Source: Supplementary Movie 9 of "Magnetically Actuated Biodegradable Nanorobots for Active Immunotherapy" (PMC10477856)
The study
The authors make porous calcium carbonate particles, about 500-600 nm across, containing the antigen ovalbumin (OVA) and superparamagnetic iron oxide (SPIO). They call them OCS-robots, and test them as a way to deliver antigen to dendritic cells for melanoma immunotherapy. A three-axis Helmholtz coil system supplies a rotating magnetic field.

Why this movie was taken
It belongs to the tests of particle behaviour near dendritic cells, before the uptake experiments. It is a grey-scale transmitted-light view of cultured cells, most likely the mouse dendritic cell line DC 2.4 used in the uptake work (the movie title says only "DC cell"). There is one panel and no fluorescent marker. Red marks and the small number 1 are a software tracking overlay on the particle, not a stain. One cell at the bottom is labelled "Targed cell" (sic). Printed scale bar 20 µm. No clock is printed; frame interval, field frequency and strength, and when the field is on are not stated for this movie.

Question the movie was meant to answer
How does the particle behave in relation to the cells, including the labelled one, under magnetic control?

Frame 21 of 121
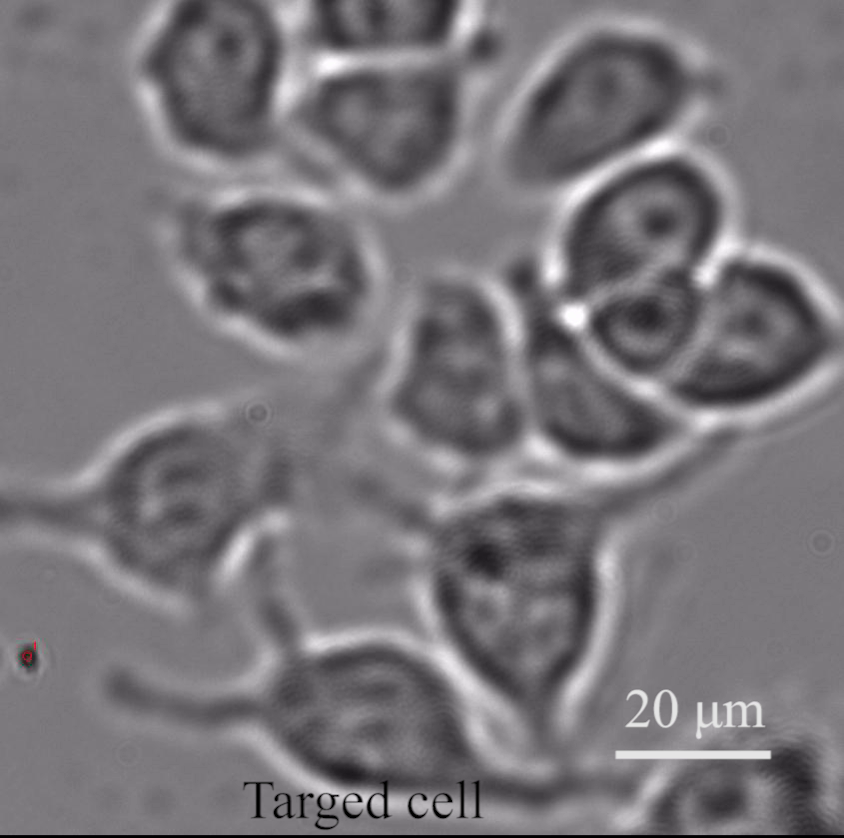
These are adherent cells, most likely DC 2.4 dendritic cells, whose job is to sample their surroundings, engulf particles and present the antigen to T cells. Some sit packed together with few visible extensions, while the lower cells stretch out actin-supported processes, which enlarge the area a cell can probe. The labelled cell has one blunt process ending freely in the medium, another reaching up toward its neighbour, and a third on the far side running toward the cell at the edge.

The other player is the OCS-robot, calcium carbonate carrying OVA and SPIO. A rotating field exerts torque on magnetic material, and near a surface that spin can become rolling, so the direction of travel can be set from outside. In other work, dendritic cells engulf particles of this size, and acidic endosomes dissolve the carbonate and free the antigen. This movie can test only the earlier step, delivery to a cell.

At this point the particle lies free in open medium, roughly 12 µm from the tip of the labelled cell's free process and about 30 µm from its body, touching no cell. It appears a few micrometres wide, so it is probably a cluster, though optical blur also enlarges it. One frame cannot show whether it is being driven.

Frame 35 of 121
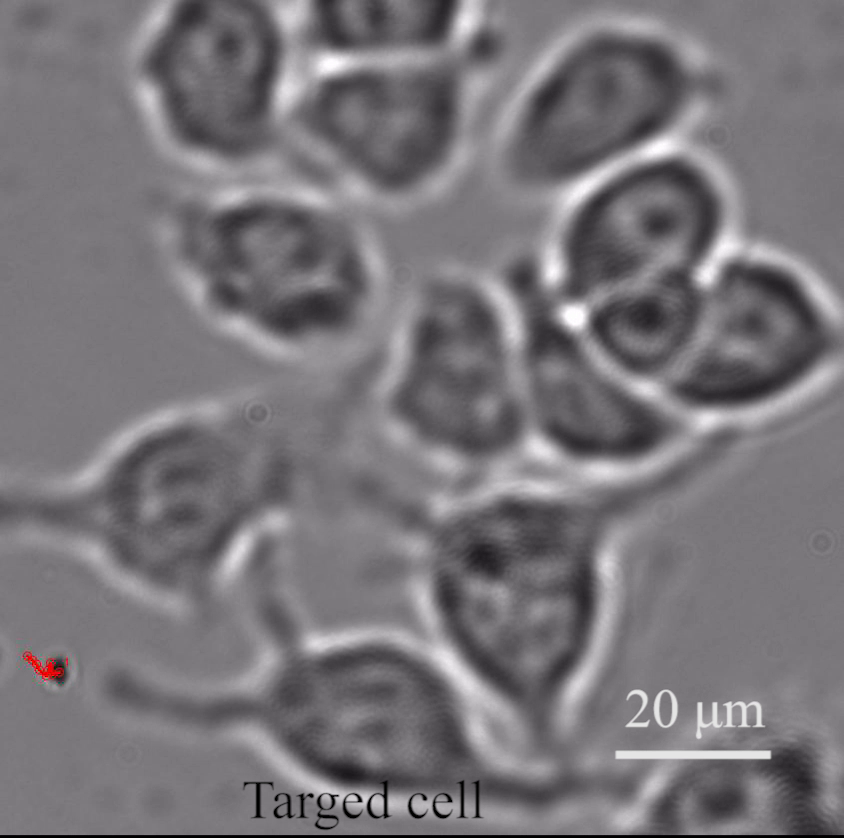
The OCS-robot, not the cell, is closing the gap. The particle has moved about 4 µm toward the labelled cell, leaving roughly 7 µm to the tip of its free process, while that process has neither lengthened nor bent toward it. No cell visibly changes shape, so nothing here suggests the dendritic cell is reaching for the particle.

The motion comes in phases. The particle first makes a fairly straight diagonal run, then hovers briefly, then moves on more directly toward the process tip. A run followed by a change of heading fits magnetic rolling along the dish, but the turn is small enough that jitter could also bend the path. The pause could be steering, brief sticking to the substrate, or thermal jitter when drive is weak.

A faint, out-of-focus particle floating beside the rounded cells offers a partial check on flow. It drifts almost 3 µm, mostly the opposite way, so the medium is not simply carrying everything toward the labelled cell, although its layer may flow differently. With field state and frame interval unknown, drive is likely rather than shown. The particle still touches no cell, so uptake cannot have begun.

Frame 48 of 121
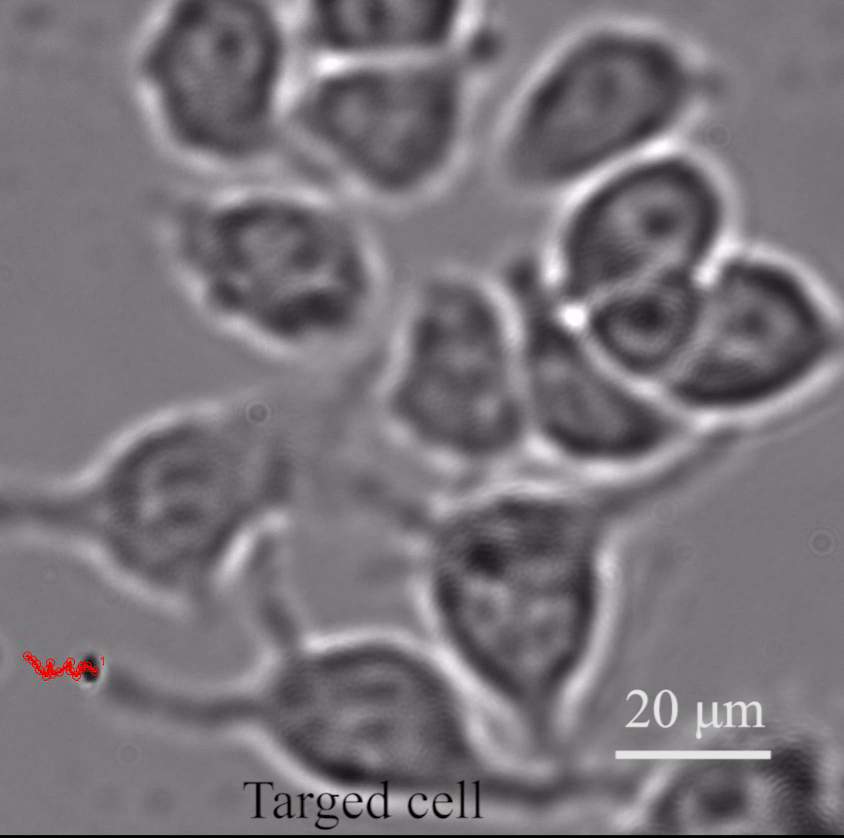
The OCS-robot has reached the doorstep of the labelled dendritic cell, and the particle has still done all the travelling. It advanced about 4 µm, roughly half of that in the last third of the interval, and now lies within about 1-2 µm of the process tip. Its blurred edge and the blunt tip nearly merge, so contact cannot be judged. The process has not extended, bent or widened, and no membrane rises around the particle, so there is no sign of capture.

The particle keeps its heading while swerving about half a micrometre to either side. Persistent progress argues against diffusion alone and fits magnetic rolling, with swerves probably from thermal jitter, uneven substrate adhesion or small steering corrections. Its image is about 1.5 times longer than wide and the long side lies across the path, as expected if an elongated cluster rolls about its long axis, although optical blur may exaggerate the shape.

The out-of-focus floating particle edges slightly the other way again. A uniform current toward the labelled cell is therefore unlikely, but this tracer lies in another layer and cannot report flow right beside the dish.

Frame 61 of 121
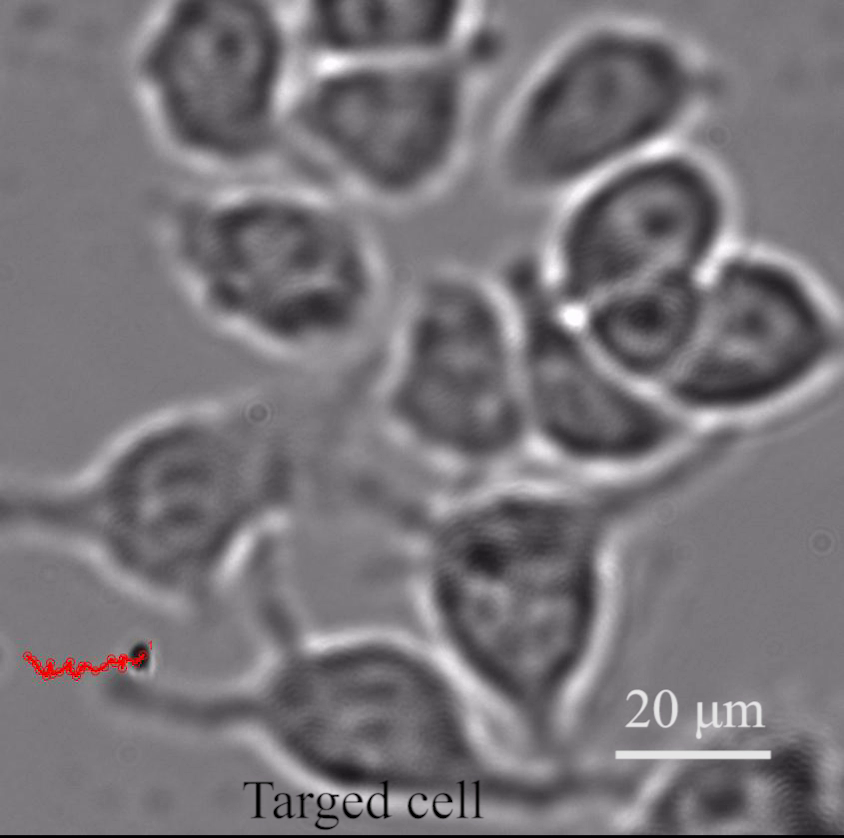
The OCS-robot passes the labelled dendritic cell's free process without being captured. Whether or not they touched at the tip, no lasting bond formed: the particle veers to the side facing the neighbouring cell and now travels beside the process, with about 2 µm of medium between their edges and roughly 17 µm left to the cell body.

The particle covers nearly 7 µm, faster overall than before. It advances steadily past the tip, hesitates only momentarily beside it, then makes its quickest run at the end. The hesitation could be a fleeting interaction with the membrane or substrate, but similar hovering occurred in open medium, so it is not evidence of binding. The process stays still, with no ruffle or cup.

Renewed progress toward the cell body fits magnetically driven rolling, and the distant floating particle again drifts about 2 µm the other way. The sidestep may be deliberate steering, or passive deflection by the process or local flow. In phagocytosis generally, receptors must hold a particle before actin can wrap it; such a hold is not seen here.

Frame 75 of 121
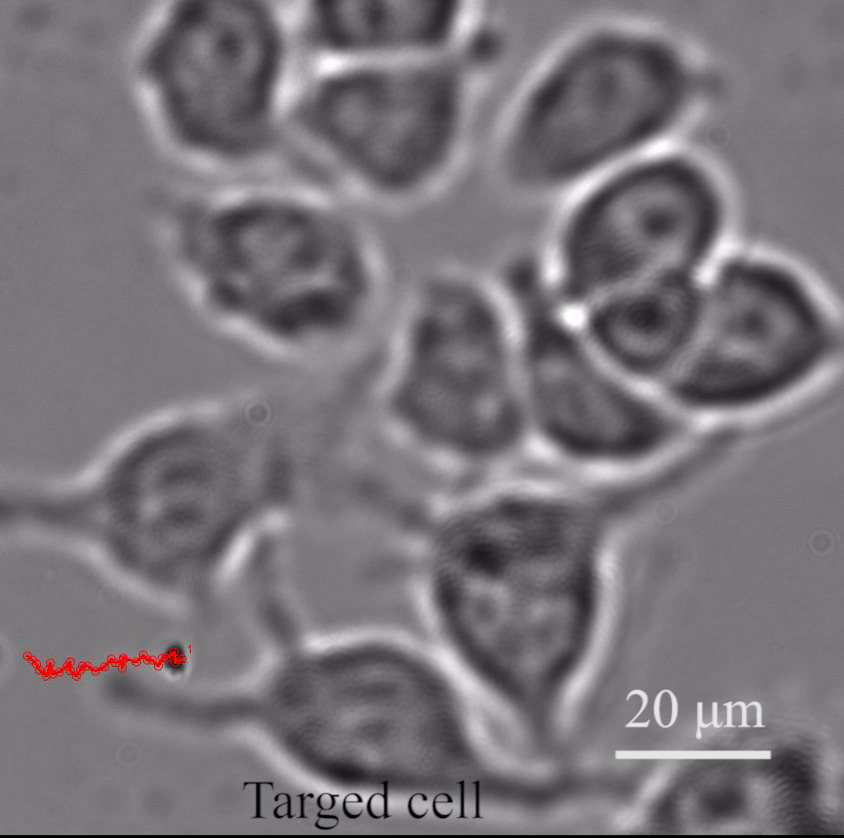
The OCS-robot is entering the open pocket bounded by the labelled dendritic cell's free process, its body and the process that reaches toward the neighbour. The particle advances about 4.5 µm, so roughly 12-13 µm of medium still separates it from the cell body. It moves more slowly than in the last interval, in small zigzags with momentary slowdowns, but without a long stall or reversal.

The particle's path argues against the cell doing the transport. On other cells, particles bound to thin protrusions can ride inward on retrograde actin flow (PMC2518865). Here the particle is not on the process: the medium between their edges widens to about 3 µm as the process angles away. External propulsion, probably magnetic rolling, fits better. The floating particle far from this cell keeps drifting mostly the opposite way, so a general current does not explain the approach, although local flow near the dish remains possible.

The cell's outline stays still, with no visible ruffle or cup. The particle's heading would bring it near the base of the neighbour-directed process, but neither contact nor uptake has begun.

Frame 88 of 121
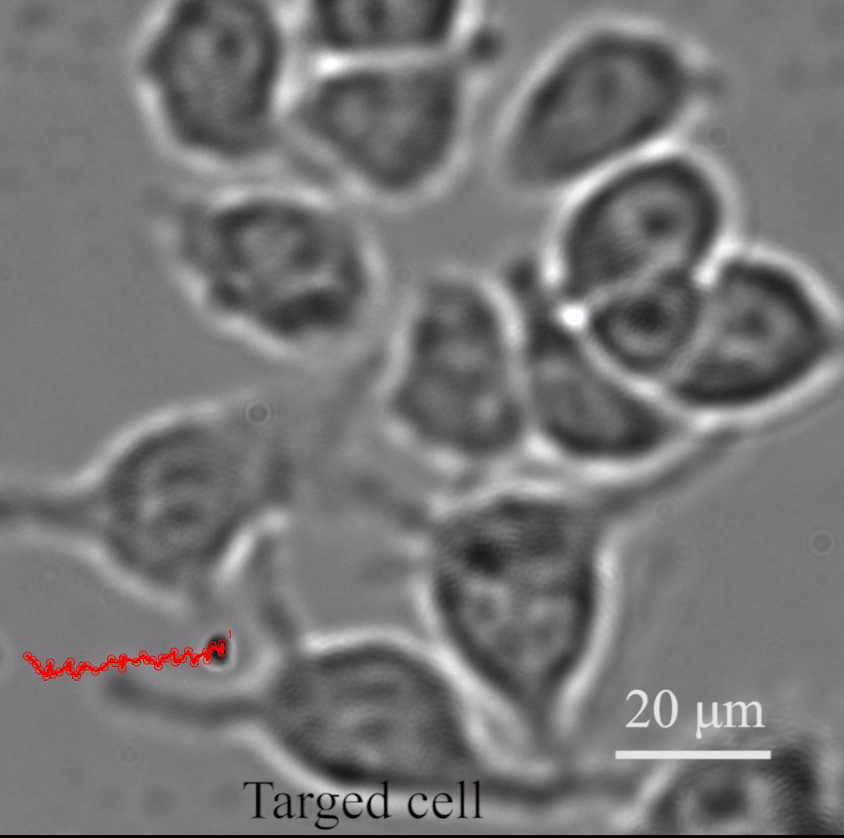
The OCS-robot is still doing the travelling and is now deep in the pocket between the labelled dendritic cell and its upper neighbour. The particle advances about 5.5 µm, a little farther than last time and at a nearly even pace. About 7 µm of medium remains before the cell body and the base of the neighbour-directed process.

The steady pace cannot by itself separate rolling from flow, because cell surfaces should hinder both: tight confinement slows surface-rolling robots too (PMC9586970). Evidence against bulk flow comes instead from the out-of-focus floating particle, which keeps moving across and slightly against the OCS-robot's direction. Magnetic rolling therefore still fits better. The small, repeated zigzags may come from an irregular cluster rolling unevenly, but thermal jitter or tracking error could add to them.

The particle also edges about 1 µm toward the neighbour, so its heading points at the base of the linking process rather than the middle of the labelled body. Neither cell ruffles, extends or forms a visible cup, so the particle remains undelivered and uptake has not begun.

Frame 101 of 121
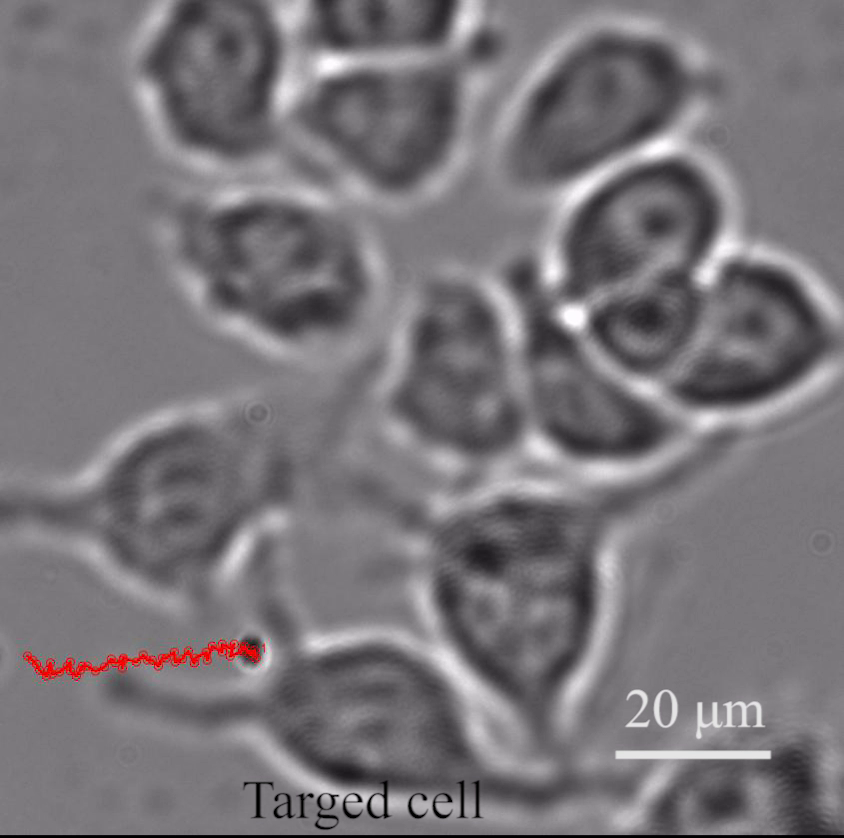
The OCS-robot is almost at the labelled dendritic cell, closing on the corner where the cell body gives rise to the neighbour-directed process. The particle advances a little over 4 µm, less than last time, slowing in the first half and then returning to roughly its earlier pace. The small loops in the tracking trace are not matched by reversals of the particle itself, which moves forward throughout. Only about 2-3 µm now separates its edge from the cell; their bright optical rims begin to overlap, so fine membrane contact cannot be excluded.

The particle's drift toward the neighbour has stopped, with a slight dip toward the labelled body. The levelling may be steering or jitter. Hydrodynamic hindrance from nearby cell surfaces could explain the temporary slowing, but the recovery of pace shows that the particle is not held. Magnetic rolling remains the likeliest drive, and the distant floating particle moves about 3 µm the opposite way.

The cell keeps its outline, with no visible ruffle or cup. This is close delivery, before any demonstrated binding or uptake.

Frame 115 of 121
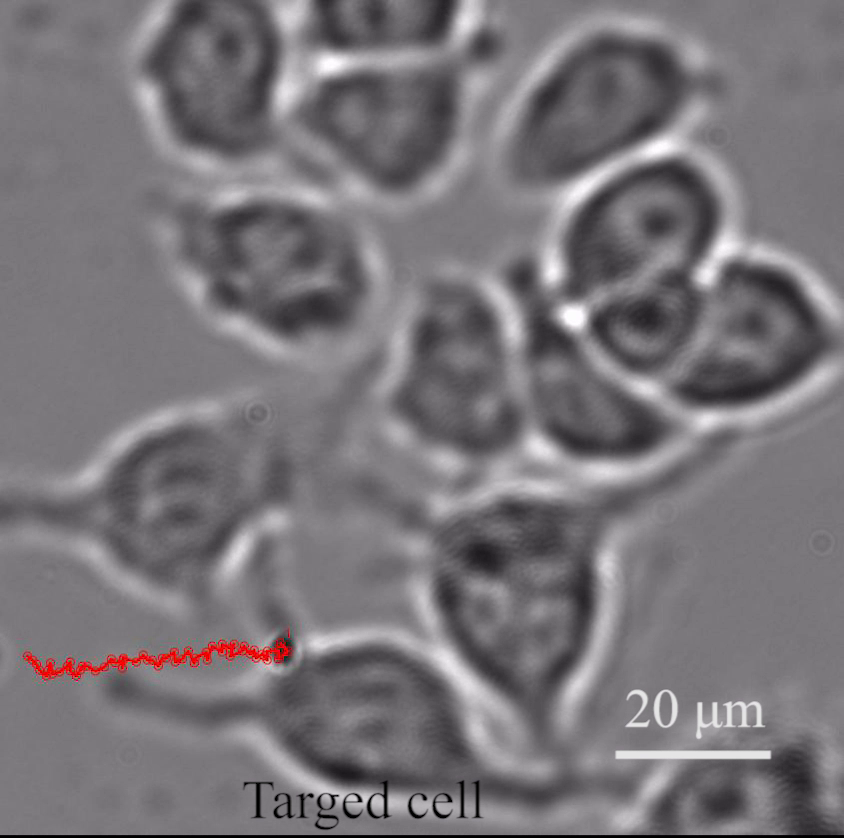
The OCS-robot has reached the labelled dendritic cell at the corner where its body gives rise to the neighbour-directed process. The particle advances about 4 µm at an uneven pace, dipping slightly toward the body before turning up at the end. Its leading edge meets the cell's outline well before the end of this interval, yet it continues for about another 1.5 µm, until its centre lies near that outline. Contact is likely, although the particle could be sliding just above or below the sloping cell edge, and blur makes both outlines uncertain by about a micrometre.

The particle's last steps shorten, which could reflect obstruction by the cell, a first adhesive hold, or another of the pauses it made in open medium. Its partly bright rim still sets it apart from the cell, and no ruffle or cup is visible, so internalisation is not shown. Binding would require it to stay put despite continued drive.

The cell has not moved to meet it, so the delivery was external, most likely by magnetic rolling. Receptor engagement and actin-driven engulfment, known from other phagocytes, remain untested here.

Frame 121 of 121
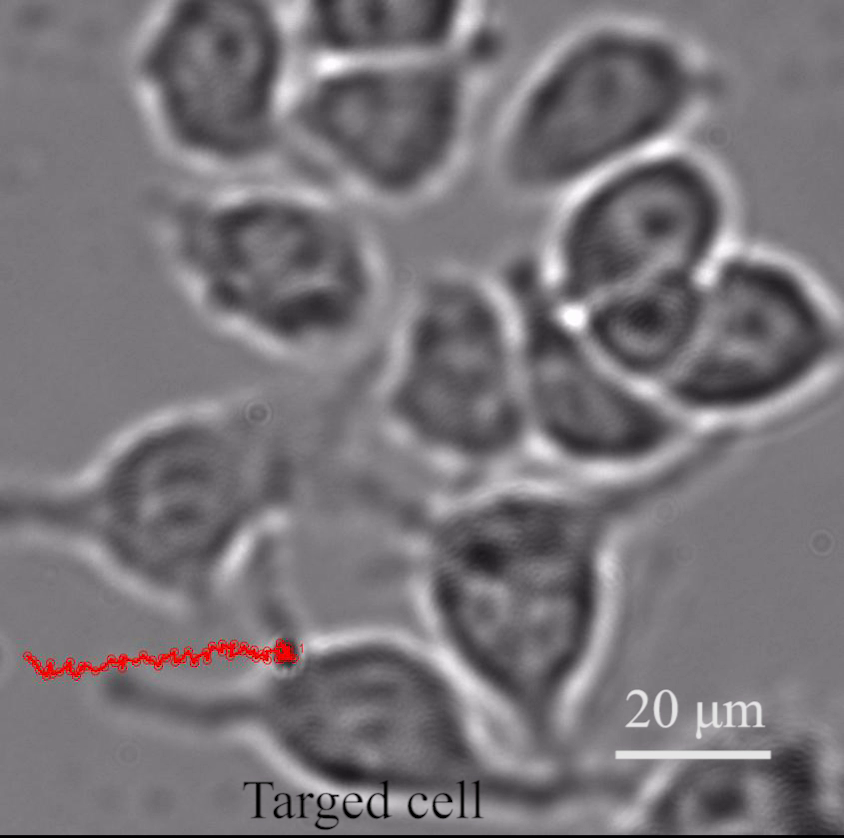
The OCS-robot has nearly stopped advancing and stays at the labelled dendritic cell, in the corner between its body and the base of the neighbour-directed process. The particle shifts back and forth within about 1 µm and gains less than 1 µm overall, about a third of its usual progress and less than in its slowest equal stretch in open medium. The halt looks real, but it rests on only a handful of new images.

The halt does not show that the cell is holding the particle. In the study's cell-free steering movie, an OCS-robot also stops and wobbles in place between driven runs. Here the operator may have stopped or changed the drive at the target, or the particle may spin against the cell as a barrier or hang on a loose membrane tether. Pulling it away or reversing the field would test adhesion.

The cell's outline stays unchanged, with no visible ruffle or cup, and the particle remains distinct at its edge. That stillness says little about the cell's willingness to engulf: phagocytic cups in macrophages take 2-3 minutes even when antibody receptors are engaged (PMC7948798), and contact here may be much briefer. The movie supports delivery to the cell's edge, probably by magnetic rolling. Firm binding, engulfment and antigen release are not shown.

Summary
Dendritic cells engulf particles and present their antigens to T cells. The OCS-robot brings OVA in a carbonate carrier, and its SPIO lets a rotating field spin it, probably so that it rolls along the dish. Times are frame numbers because the interval is unknown; frames 21-121 hold only 61 distinct images. At frame 21 the particle, apparently a cluster, lies in open medium about 30 µm from the labelled cell's body. By frame 48 it nears the tip of that cell's free process, and between frames 48 and 61 it passes the tip without being held. It then crosses the pocket between the labelled cell and its neighbour in small zigzags, with about 12-13 µm left at frame 75 and 2-3 µm at frame 101. By frame 115 it reaches the corner between the cell body and the neighbour-directed process, and through frame 121 it wobbles there with little net travel. Its net displacement is about 33 µm. The cells keep their outlines throughout while their internal texture shifts slightly, so the particle did the travelling.

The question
The movie answers the question partly. The particle travels persistently to the labelled cell, bypassing its free process (frames 48-61), crossing open medium (frames 61-101) and halting at the cell's edge (frames 115-121). The nearly direct path and static outlines argue against diffusion alone or cell-driven transport, and fit magnetic rolling. A faint, out-of-focus particle floating about 70 µm away drifts some 14 µm mostly the opposite way, so a uniform current is unlikely; its different layer leaves local flow possible. In the study's cell-free movies, OCS-robots reverse and turn through a set track, with other particles in view moving far less during a driven run, so such steering is feasible. In this movie magnetic control itself is not demonstrated: the field state is unknown and no commanded turn or field-off period is identified. Contact at the end is likely but cannot be confirmed in this focal plane. Adhesion, engulfment and antigen release are not shown.

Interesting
First, the particle passes very close to the free process without being captured. The process may bind poorly, contact may be too brief, or the particle may never have touched it. I am confident of the passage, not the cause. Repeated passes at different speeds and heights, with labelled membrane, would separate these.

Second, the particle halts at a corner but keeps wobbling within about 1 µm. It may be loosely tethered, spinning against a barrier, or parked because the drive was changed; OCS-robots in the cell-free steering movie also halt and wobble between runs. The cell's stillness is weak evidence too. If the zigzags, about 0.4 µm sideways per image, are no larger than thermal motion allows for a freely moving particle this size, the whole movie probably spans a minute or less, too short for the 2-3 minutes a macrophage phagocytic cup takes (PMC7948798). Reversing the field after several minutes, with and without receptor blockade or actin inhibition, would test binding.

Third, the particle looks several times larger than a single 500-600 nm robot, about 3.4 by 2.4 µm, with its long side across the path. An elongated cluster rolling about its long axis is plausible, but blur contributes to the size and shape. Clustering could change antigen dose and favour phagocytosis or macropinocytosis over smaller-scale endocytosis. Fast, high-resolution imaging of sorted single and clustered particles, followed by OVA uptake measurements, would test this.

